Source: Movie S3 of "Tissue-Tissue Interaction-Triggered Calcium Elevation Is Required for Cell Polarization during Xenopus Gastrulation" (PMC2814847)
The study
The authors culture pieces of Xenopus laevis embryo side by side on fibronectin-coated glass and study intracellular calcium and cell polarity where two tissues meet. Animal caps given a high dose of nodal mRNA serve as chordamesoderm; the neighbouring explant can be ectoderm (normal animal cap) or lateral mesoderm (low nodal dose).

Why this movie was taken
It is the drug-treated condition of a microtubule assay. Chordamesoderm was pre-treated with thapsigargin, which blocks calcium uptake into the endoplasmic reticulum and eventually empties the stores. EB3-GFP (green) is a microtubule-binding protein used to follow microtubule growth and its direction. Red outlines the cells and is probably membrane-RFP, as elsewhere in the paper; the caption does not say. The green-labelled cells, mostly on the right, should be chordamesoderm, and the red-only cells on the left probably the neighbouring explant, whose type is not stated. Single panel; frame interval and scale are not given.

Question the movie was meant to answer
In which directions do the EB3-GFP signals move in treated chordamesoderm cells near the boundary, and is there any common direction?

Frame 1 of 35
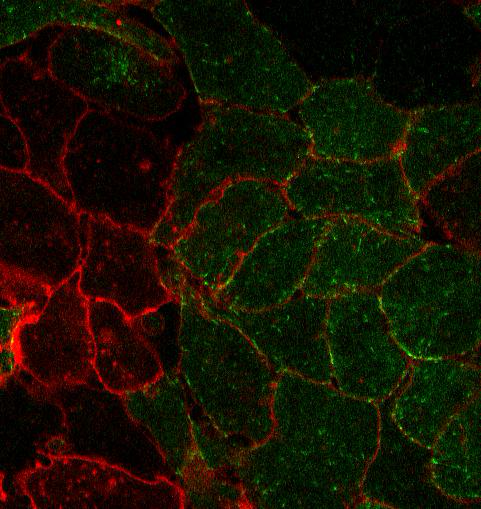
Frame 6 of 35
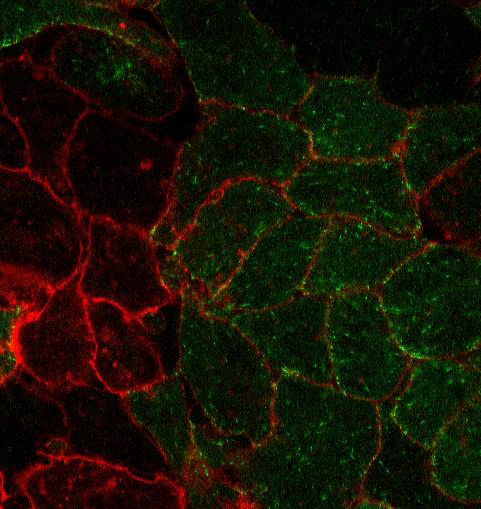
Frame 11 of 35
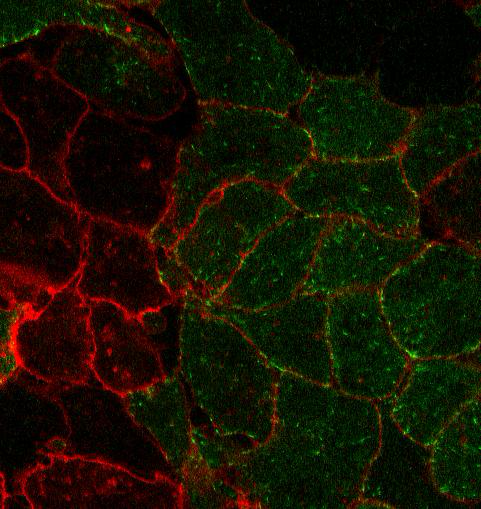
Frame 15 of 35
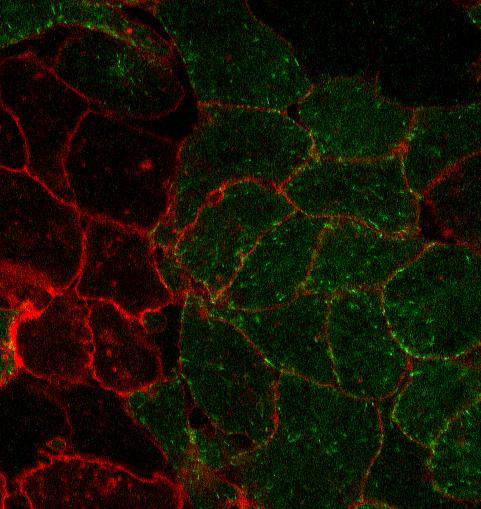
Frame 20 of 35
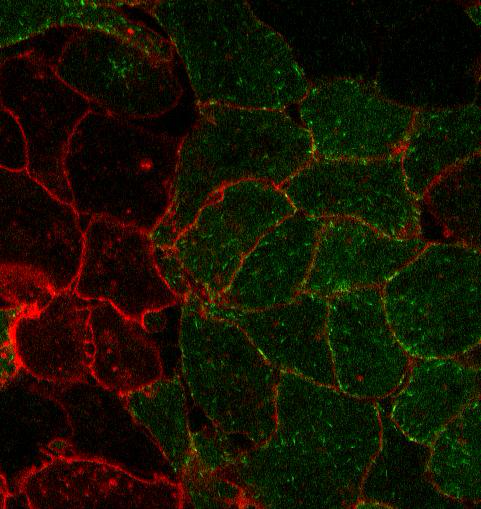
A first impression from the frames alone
Strong one-way microtubule growth in some treated cells beside outward growth in their neighbours. Comets in two cells run almost all toward the boundary side (49 of 53 and 65 of 67 in the notes). Three boundary cells are mixed and a deeper cell is biased away (16 of 63 toward). Contact with the boundary alone therefore does not predict direction. Inference: a partial or uneven drug effect could leave polarity in some cells. Alternatively, each cell's bias may only reflect where its organising centre or nucleus lies relative to the optical section. A local cell-pair cue is a third option.

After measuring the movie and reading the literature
One-way microtubule growth in some drug-treated cells
In one movie of frog tissue treated with a drug that empties calcium stores, microtubules grow mostly one way in 8 of the 17 cells measured, including five away from the tissue border, and in mixed or weakly biased directions in the other nine; why the cells differ is not known.

Cause cannot be tested here: this is one movie, with no untreated EB3 partner, no calcium signal in these cells, no centrosome marker and one optical plane.

What is seen: EB3-GFP comets mark growing microtubule ends in thapsigargin-treated chordamesoderm. Strict tracking leaves about 2-7% false tracks by frame shuffling. Cells A and B send 33 of 35 and 32 of 33 comets leftward, the boundary side. Boundary neighbours C, D and E are mixed, and deeper J runs mostly away, 8 of 34. Redrawing the outlines smaller or larger does not change A and B. A track-free measure agrees, except that C looks moderately biased. Drift is about half a pixel per axis. The first reader's observation is confirmed.

It was too narrow, however. Eight of 17 cells are one-way at resultant 0.65 or more, and five (H, I, K, M, Q) lie away from the boundary. K, M and N have only 8-15 tracks. The 16 cells other than O share a leftward tendency (p=0.015), but they come from one field and neighbours may not be independent. Bias shows no fall with distance (rho +0.37, p=0.16). A cue private to A and B is therefore unlikely.

A point source that is central in outward cells and displaced in one-way cells is the best description, but only partly. Directions diverge in 16 of 17 cells. On held-out frames a source beats a single direction in 4 of the 8 one-way cells (A, B, I, Q); it loses in H and M, and neither model predicts K or N. B reverses at the higher threshold. Where comets happen to be visible also matters: a central source would already give 0.51-0.62 in A, I, K and M, but only 0.05-0.29 in B, H and Q. Asymmetry within the plane is thus clearest in B, H and Q, and the section may create much of it in the others. Leftover polarity after partial drug action remains possible and untested.

The source paper says the treated tissue is 'more radial'. All seven figures and both supplementary figures were viewed; none plots EB3 direction. The nearest opened paper, PMC2223072, reports monopolar growth toward the boundary in untreated cells, fading with distance. What is left as new is that 8 of 17 cells are one-way in one treated movie, five of them deep. It is a new case of a known kind. Z-stacks with centrosome and calcium markers, with vehicle controls, would decide.

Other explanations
1. Residual boundary polarity from partial or uneven drug action (about 35%; compatible with the above, as it could place the source). For: 16 cells (O excluded) share a leftward tendency, R 0.51, p=0.015; p 0.0008-0.013 at the seven other polarity cut-offs. Against: not corrected for trying cut-offs, neighbours are not independent, one field; three interface cells are mixed and J points away; leftward bias does not fall with distance (rho +0.37, p=0.16); treated explants had about no calcium flashes (Fig 1B, n=4); no calcium data for these cells.
2. The optical plane shows only part of each array (about 35% that it produces much of the bias in A, I, K and M; raised after). Against: B, H and Q remain biased; the 2008 paper finds most comets near the glass. Needs z-stacks.
3. A cue private to the A-B pair (about 5%). Against: five deeper cells do the same. For: neighbours agree marginally more than permuted (0.35 vs 0.14, p=0.048).
4. Growth along the cell's long axis (about 10%). A is close (48 deg axis, growth 226) and M roughly (42, 209); not H (103, 162), I (81, 196) or Q (87, 168). It does not choose an end.
5. Drift, tracking or display artefact (below 3%). Against: negligible drift, J runs the other way, low shuffled counts, track-free agreement.
6. Untreated tissue shows the same mixture, so the drug is irrelevant: untested (no control movie).

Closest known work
PMC2223072 (opened), same group, 2008. Same: EB3-GFP, nearly monopolar growth toward the boundary in untreated chordamesoderm cells next to it; high-nodal caps beside ectoderm strikingly biased to the boundary; bias possible before elongation; radial growth in animal cap cells. Different: no thapsigargin; bias said to weaken away from the boundary and to be absent in high-nodal caps alone. What is left as new: one-way growth in 8 of 17 cells of a thapsigargin-treated explant, five of them away from the boundary, in one movie.
PMC2814847 (source, opened): 'more radial' after thapsigargin, unquantified.
Not opened, search results only: PMC3793869 (Dishevelled in Xenopus chordamesoderm), PMC8602801 (STIM1 and end-binding protein in store depletion); their abstract openings do not mention comet direction in treated chordamesoderm. Further searches found nothing closer.

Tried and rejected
Loose tracking: about a third survives shuffling. A single off-centre source for all one-way cells: failed the held-out test in H, M, K and N. Pair-only cue: five deeper cells do the same. Fall-off with distance: not found. Long axis as sole determinant: rejected in H, I, Q. Drift and splicing: rejected. S1 as control: calcium only.

